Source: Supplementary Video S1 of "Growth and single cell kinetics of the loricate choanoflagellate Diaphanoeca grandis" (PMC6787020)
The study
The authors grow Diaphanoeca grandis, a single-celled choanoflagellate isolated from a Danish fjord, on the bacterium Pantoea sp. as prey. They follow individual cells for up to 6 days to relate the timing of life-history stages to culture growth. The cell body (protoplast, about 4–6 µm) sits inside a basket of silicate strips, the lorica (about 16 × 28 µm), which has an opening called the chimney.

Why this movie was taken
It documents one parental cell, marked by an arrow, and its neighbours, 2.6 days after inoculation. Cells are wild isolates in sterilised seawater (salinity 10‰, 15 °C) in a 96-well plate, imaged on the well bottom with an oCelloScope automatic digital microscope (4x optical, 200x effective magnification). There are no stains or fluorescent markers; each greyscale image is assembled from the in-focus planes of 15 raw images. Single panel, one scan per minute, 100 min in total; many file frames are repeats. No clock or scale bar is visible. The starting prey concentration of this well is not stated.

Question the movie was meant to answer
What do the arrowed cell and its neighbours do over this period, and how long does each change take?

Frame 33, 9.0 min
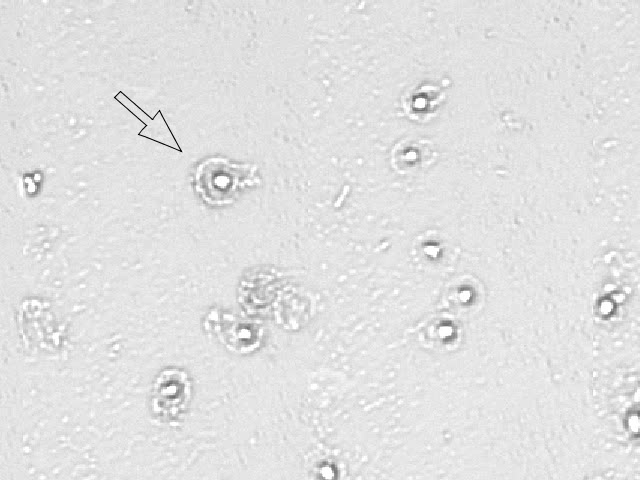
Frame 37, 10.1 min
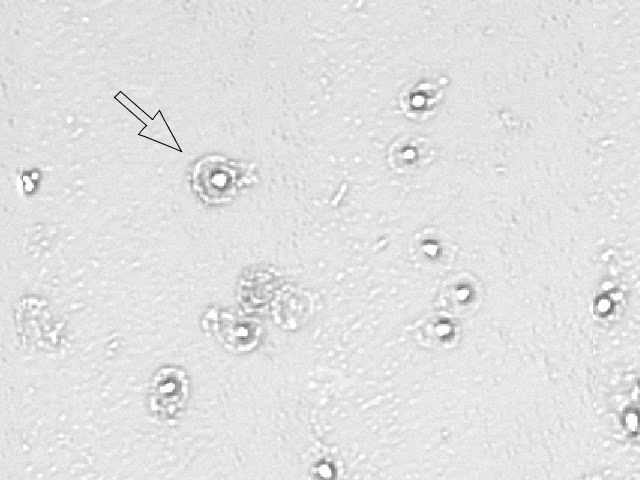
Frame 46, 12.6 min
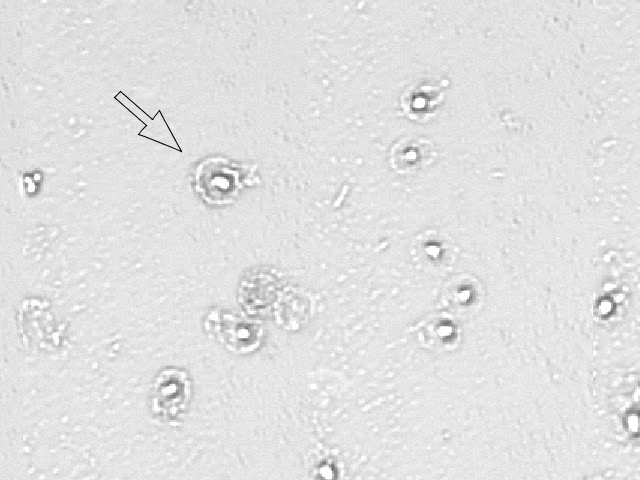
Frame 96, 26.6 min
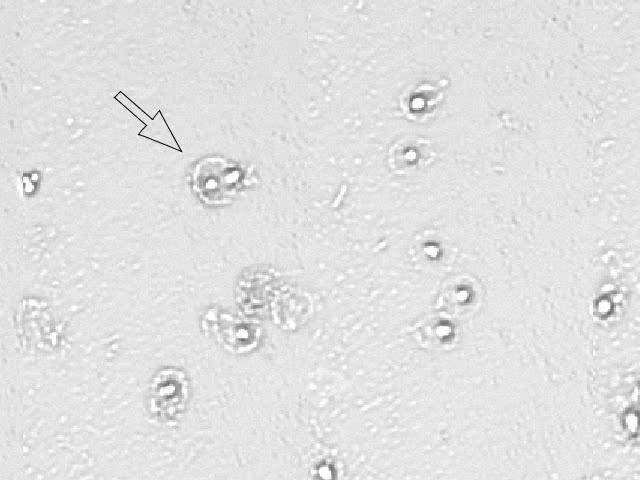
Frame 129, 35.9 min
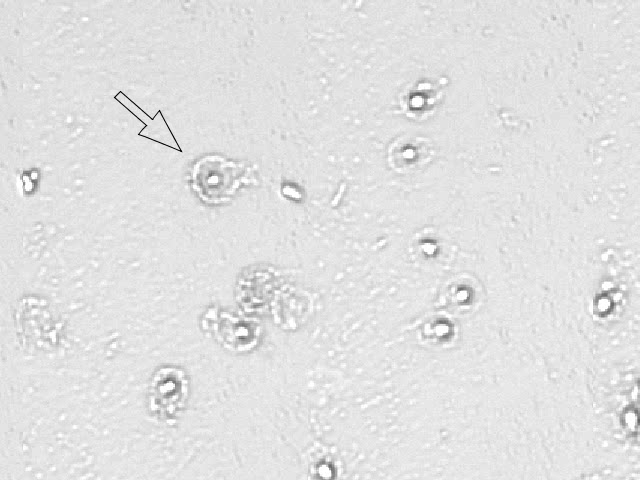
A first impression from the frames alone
A repeated pre-division sequence: refractile material ahead of the cell is lost, the cell turns oval and rounds up, then a bright arc appears and cleavage follows. Seen: in both cells that visibly divide, refractile material ahead of the protoplast merges with it or shrinks. The protoplast moves forward and becomes oval, rounds up, and then elongates beneath a new bright arc. Two bodies follow about 3 min later, and the arc can no longer be separated from the outer daughter. First change to elongation took about 11 and 13 min. Established knowledge: tectiform loricates store strips at the collar and pass them to the departing daughter. Inference: the early loss may be collar or pseudopod retraction, and the arc may be the strip bundle being gathered and passed on. If so, low-magnification, label-free imaging could predict a division about ten minutes ahead. The upper neighbour with a similar extension kept it and did not divide, so it is the loss rather than the presence of the material that would be predictive.

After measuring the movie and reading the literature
Dividing cells first shift toward the basket mouth
In all six divisions seen, the cell body of this basket-dwelling choanoflagellate first moved toward the basket mouth and a bright cap, probably stored silica strips for the daughter's new basket, lay over its forward side before it split; cells that only left their baskets also moved but showed no such cap.

Diaphanoeca grandis makes silica strips for its daughter's basket before dividing. The first reader saw, in two cells of Video S1, material ahead of the cell vanish, the body turn oval and round, and a bright arc appear before cleavage.

What came out against the claim comes first. Nothing here is labelled, so strips and collar are inferred. Loss of material is not a common rule: brightness dips and returns as the arc in 3 of 5 measured dividers, while S2 578 never dims and S2 613 does not recover. The oval-then-round step holds in 4 of 6, and 20 of 43 measured non-dividers also look oval at some time. Movement alone predicts poorly: 14 of 58 tracked cells shift by over 2 px and 4 of these divide. At least one cell moves forward and then abandons its lorica whole.

What holds is narrower. In 6 of 6 divisions, two in S1 and four in S2, the body moves toward the lorica opening and a bright cap lies on its forward side before the split. The S1 neighbour is the cleanest: about 81 quiet scans, movement from s86, arc and elongation at s97, two bodies at s100. Movement leads elongation by 11 scans there and by roughly 15 min in three S2 cells. The arrowed cell is already changing at the first scan. I saw no cap in six S2 cells that left, seemed to leave or shifted without dividing, though this scoring was not blind. Steady neighbours and removal of repeated frames argue against drift.

The probable explanation is known biology. PMC5046948 images strip bundles on the collar of D. grandis, with four bundles marking a cell about to divide. The source marks presumed strips on this daughter (Fig. S8). In three S2 cells the bars can be followed by eye into the cap. Collar shortening would explain the body's shift, because the collar anchors the cell, but it is untested.

Fig. S7 shows part of the sequence without comment; Fig. S9 begins at two cells and Fig. 2 has no such stage. No open paper found gives the timed order, but Leadbeater's studies could not be read. What may be new is the live order, its lead time, and a cap that separates division from abandonment in this small sample.

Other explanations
1. Collar or pseudopod retraction without strips (about 15%). For: dimming accompanies movement in 3 of 5. Against: bars discrete and steady for about 80 scans in the neighbour, and followed into the cap in 3 S2 cells.
2. Lens or halo effect of a rounding cell producing the arc (about 10%). For: bright-field projection, clipped whites. Against: cap on the forward side only in 6 of 6, and not seen in 6 moving cells that did not divide.
3. Drift, refocus or repeated frames (under 3%). Against: repeats removed, frames registered, nearby cells steady. Only two near-duplicate sample pairs in S2, one (f241/f246) inside the 578 division.
4. Prey or debris (under 5%). Against: same order before six divisions.
5. First reader's version, loss of material as the predictor: not supported as stated; S2 578 divides without dimming and S2 613 without recovery.

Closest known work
Nearest opened: PMC5046948 (passages). Same: D. grandis stores strip bundles on the collar; four bundles mark a cell about to divide; daughters inherit the set. Differs: labelled still images, without time course, forward shift, cap or lead time. Left as new: the timed live order in 6 divisions, and the contrast with abandonment.
PMC6787020 (source, opened): same cell; Fig. S7 displays part of the sequence without describing it.
PMC4855756, PMC4012994, PMC7895527, PMC6481868: search openings only, not opened.
Leadbeater's studies of tectiform division (source refs 11 and 14) could not be read. From memory they may describe this; that is a lead, and the main reason not to claim more novelty.

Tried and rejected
- High-threshold segmentation failed; repeated at a lower threshold. Background 223-226, whites clip.
- Forward dimming as the common sign: rejected (3 of 5).
- Oval shape as a sign: rejected as specific. 20 of 43 measured non-dividers exceed 1.8 at some time and 16 of 43 have a median above 1.6. In S1, non-dividing cell 170 has median 2.64. Some of these are small or dim cells measured poorly.
- Displacement as predictor: 14 of 58 tracked S2 cells move over 2 px. Only 4 are dividers; the rest are 2 leavers, 1 probable leaver (220), cells that shift without dividing (436; 112; 317 and smaller moves) and tracker errors (e.g. 618, 136). Poor on its own.
- The leaver S2 628 is oval throughout and shows no clear earlier forward stage; 220 turns oval and moves but has not left by the last decoded frame.
- S2 minutes are approximate; the Fig. S11 clock would make 60 frames nearer 17 min.

